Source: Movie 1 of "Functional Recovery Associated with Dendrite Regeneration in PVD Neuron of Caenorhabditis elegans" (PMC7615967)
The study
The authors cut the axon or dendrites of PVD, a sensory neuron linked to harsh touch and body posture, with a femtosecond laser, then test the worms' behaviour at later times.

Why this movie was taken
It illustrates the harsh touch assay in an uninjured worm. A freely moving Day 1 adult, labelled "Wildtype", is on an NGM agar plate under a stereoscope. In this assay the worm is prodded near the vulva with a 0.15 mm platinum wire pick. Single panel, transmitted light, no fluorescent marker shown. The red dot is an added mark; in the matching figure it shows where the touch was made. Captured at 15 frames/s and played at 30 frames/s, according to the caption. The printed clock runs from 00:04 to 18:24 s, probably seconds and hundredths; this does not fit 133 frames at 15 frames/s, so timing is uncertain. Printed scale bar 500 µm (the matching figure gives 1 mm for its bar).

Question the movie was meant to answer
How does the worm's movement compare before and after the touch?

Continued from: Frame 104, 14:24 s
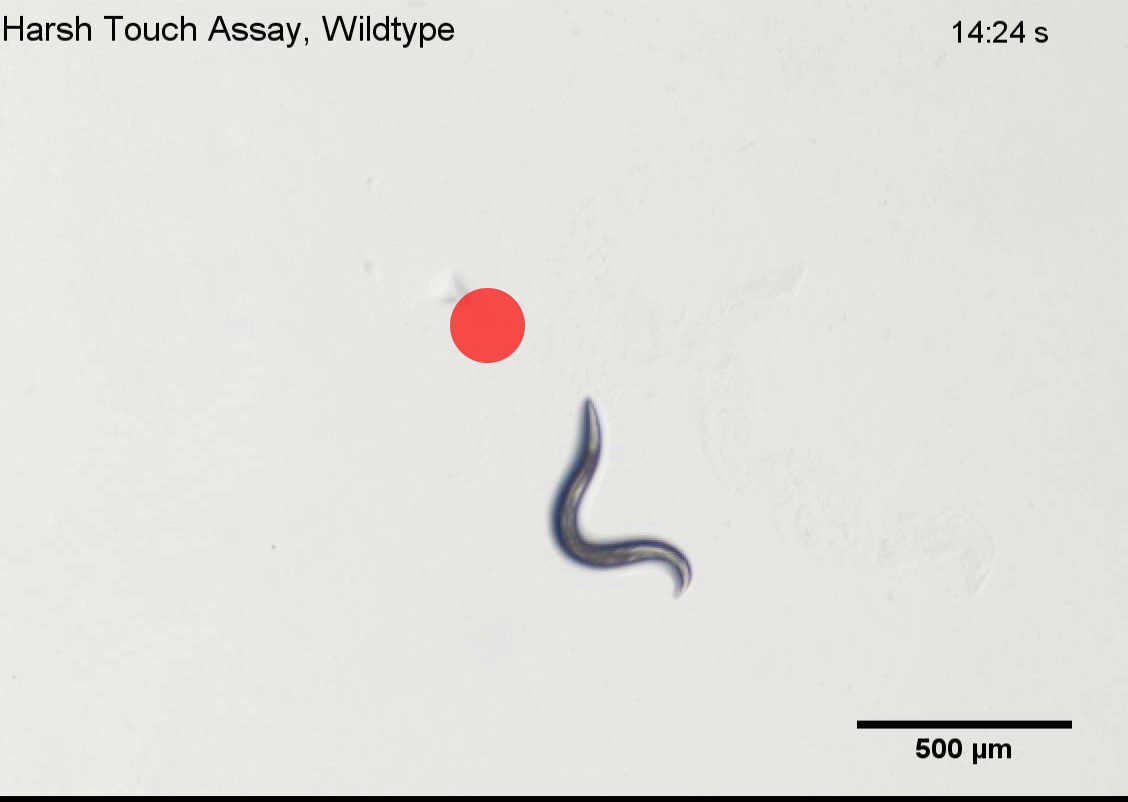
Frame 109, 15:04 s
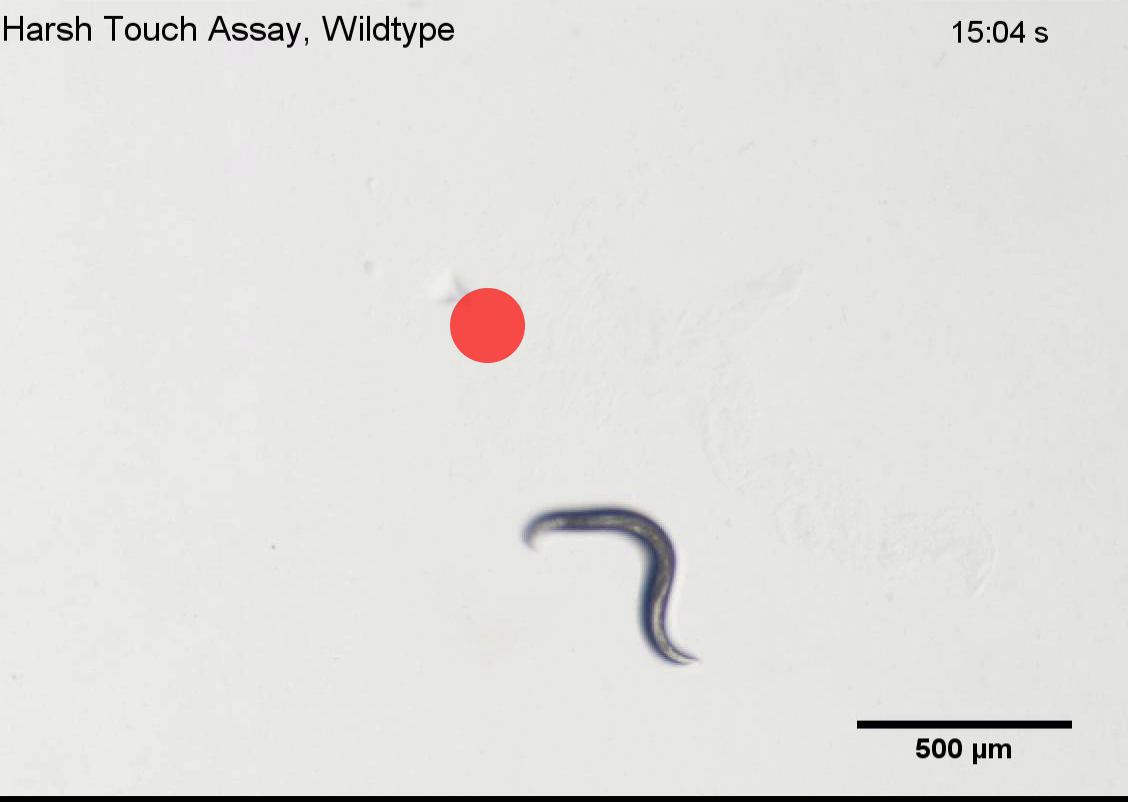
The worm is still reversing about 3.9 clock seconds after backing began, but its drive comes as one lurch and then a slow wave. In the first step, up to 14:32, the deep midbody bend runs forward and hooks the head, the tail bend moves into the rear trunk, and the body makes more than half of its backward slide of roughly one-quarter of its length. After that the tail tip moves little per step, though the bend still creeps headward into midbody and a new opposite bend forms at the tail, and by 15:04 the wave has almost stopped. A-type motor neurons therefore probably remain active under AVA, with the drive now waning. The lurch is probably exaggerated by missing frames, since a similar jump of posture came at 12:08.

The head uncurls, straightens and by 15:04 hooks toward the inside of the midbody bend, so the body turns through roughly a right angle. In other work, long reversals often end in a deep turn (PMC3614513), and this could be its start. It could equally be an ordinary head swing, since no tailward wave or omega loop is visible.

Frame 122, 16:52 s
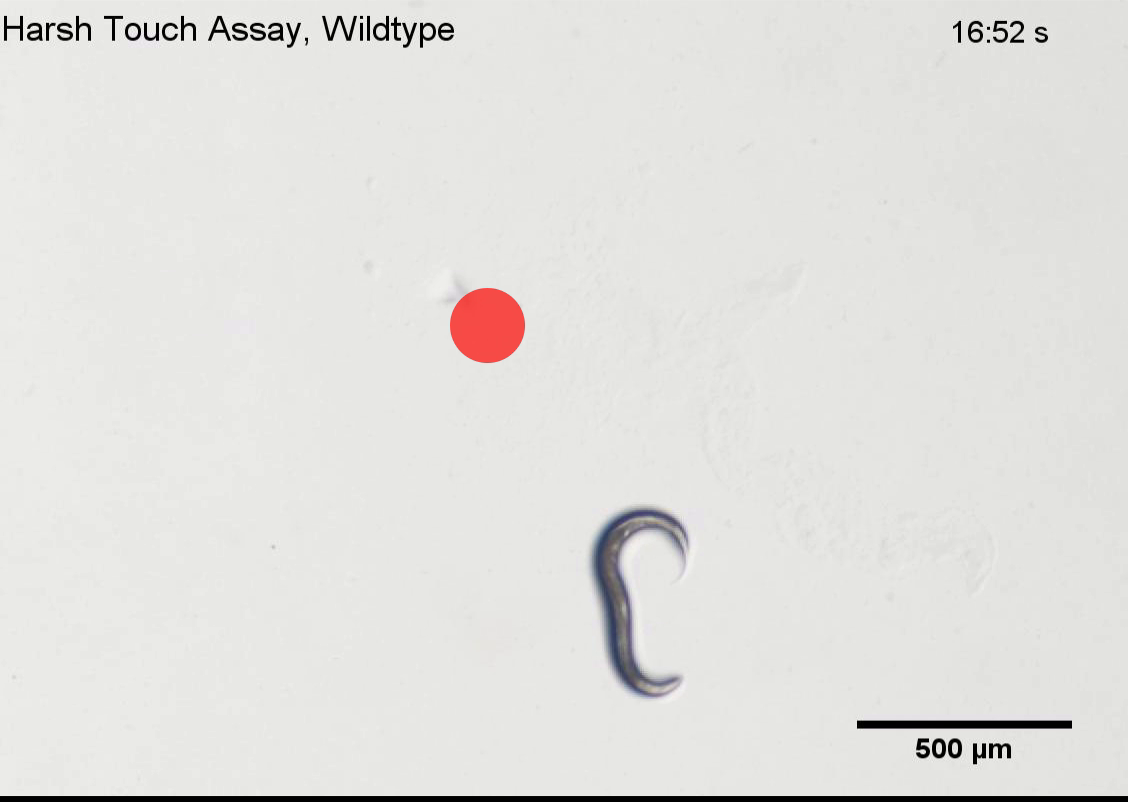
The worm ends its reversal with an omega turn and then leaves the touch site head-first, which settles the 15:04 doubt in favour of a deep turn. The head curls inward until it meets the trunk by 15:36, slides along it to the tail by 15:56, and emerges past it by 16:20. The deep bend stays almost fixed on the agar while the body threads through it, so by 16:52 it lies near the tail: bends now pass tailward, and forward drive has resumed.

AVA and A-type output has probably given way to AVB and B-type output, with the head and neck muscles on one side contracting unusually strongly. In other work, RIV and SMDV neurons drive this ventral bending, and tyramine from RIM links reversal to the turn during touch escape. Ventral is not identifiable here.

The heading has nearly reversed, so forward crawling now extends the retreat. The spontaneous reversal lacked such a turn, which strengthens the case for an evoked escape, but does not single out PVD.

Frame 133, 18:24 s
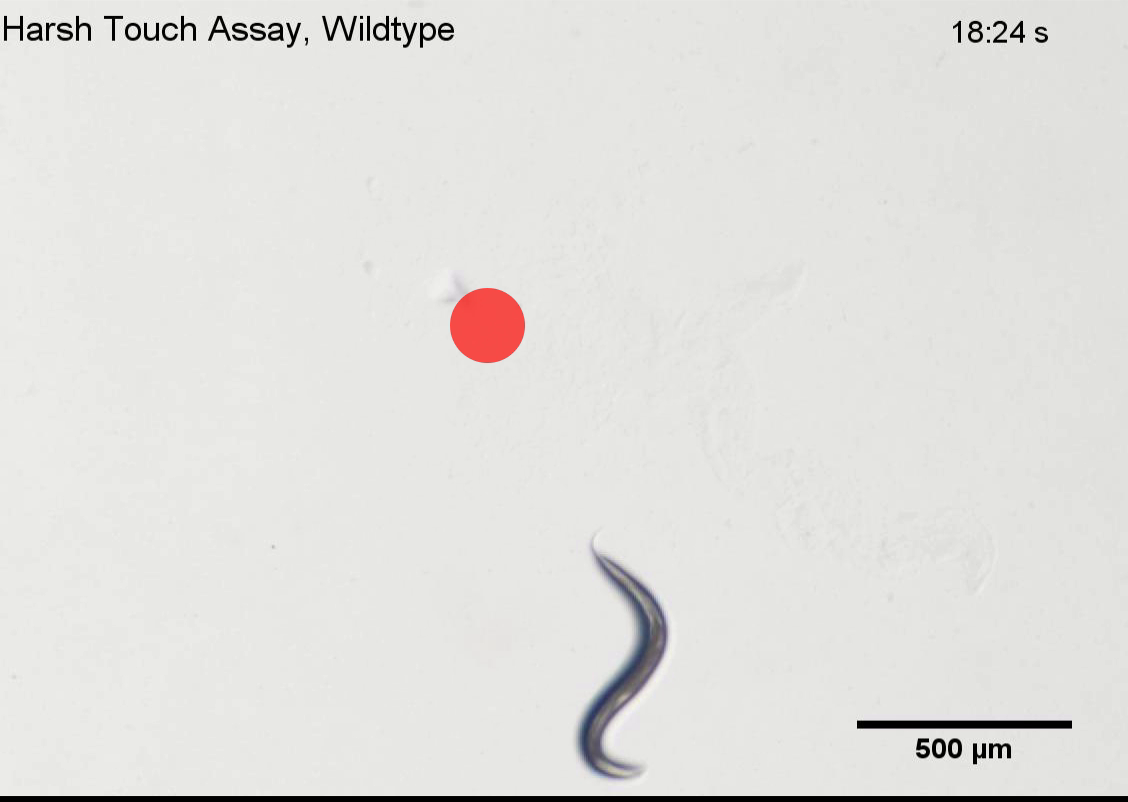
The worm continues its escape by crawling forward after the omega turn. The turn's deep bend shallows and runs off the tail by 17:24. The neck bend behind it then travels down the trunk and fades at the tail by 18:24, while two new, alternating bends follow from the head. This sustained tailward order supports the proposed return to AVB and B-type output.

One full cycle takes about 1.4 clock seconds, against about 1.8 before touch. The trunk gains roughly one-fifth of a body length or a little more per cycle, against the earlier one-sixth, so quicker bending and a larger gain per bend contribute about equally to the higher speed. The bends are also deeper than before touch. They still slide backward over the agar in about the same proportion, so slip persists.

After the prod, slow crawling has therefore given way to a long reversal, a deep turn and faster forward retreat. This fits a harsh-touch escape with arousal probably outlasting contact, but one uninjured worm that also reversed spontaneously cannot isolate PVD's contribution.

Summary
*C. elegans* crawls by passing alternating muscle bends along its body. In other work, AVB and B-type motor neurons drive forward crawling, AVA and A-type neurons drive backing, and PVD, a harsh-touch sensor, contacts these command circuits. None of this neural activity is visible here.

Before touch, the worm crawled slowly forward with slipping bends, reversed spontaneously for about 2 clock seconds (about 06:20–08:32), then resumed forward crawling. The wire reached midbody between 10:20 and 10:56, while the forward wave kept passing from head to neck and the body crept on at its baseline pace. Within about a quarter of a clock second of the wire's sharpest contact, as it lifted (11:04–11:12), bends began moving headward. The worm backed for nearly 4 clock seconds, fast until about 14:32 and then waning. It made an omega turn at about 15:04–16:20 and, by 16:52, was crawling forward on a nearly reversed heading. By 18:24 it was bending faster than before touch. This sequence fits a touch-evoked switch from forward to backward command, followed by a turn and sustained forward retreat.

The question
The movie answers this partly. Movement clearly differs before and after touch. Forward crawling covered about one-sixth of a body length per cycle of about 1.8 clock seconds. Afterwards the worm reversed long and strongly (11:12–15:04), made an omega turn (to 16:20), and crawled forward about one-fifth of a body length or a little more per 1.4 clock seconds (16:52–18:24), somewhat less than twice as fast.

Cause is less certain. This worm also reversed untouched (about 06:20–08:32), although more briefly, about half as fast and without a deep turn. The contact moment is hidden by the wire, and the scale is doubtful. The clock counts seconds and sixtieths and fits recording at 15 frames per second, but sudden posture jumps (12:08, 14:32, 16:52) suggest missing frames. One uninjured worm cannot show that PVD is responsible.

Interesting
The touch-evoked reversal was about twice as fast as the spontaneous one, mainly because bends travelled along the body nearly twice as fast. Grip improved only slightly: the body slid about half as far as each bend travelled, against two-fifths before. Stronger A-type drive may explain both the speed and the deeper bends. I am moderately confident; wave speed, curvature and slip could be measured in many worms, with calcium imaging of AVA and A-type neurons.

The worm backed away although it was prodded near midbody, whereas in other work stimulating PVD with light sped forward movement without changing the chance of reversal (PMC6435754). The wire's last visible contact lay a little ahead of midbody, so it may have recruited anterior receptors; prodding behind the vulva also sometimes makes worms back up (PMC11756856). My confidence is low. Prods at graded positions could be compared in worms lacking PVD and worms lacking the touch receptor neurons; *mec-4* mutants alone would not suffice, since their touch neurons can still respond to harsh stimuli (PMC7010410).

Faster forward bending lasted at least until 18:24, over 7 clock seconds after release, suggesting arousal that outlasts contact. In other work, touch neurons release FLP-20 peptides that raise locomotor activity after aversive touch (PMC6162336). I am moderately confident in the change but not its cause. Longer tracking, sham wire approaches, and *flp-20* or tyramine mutants could test it.

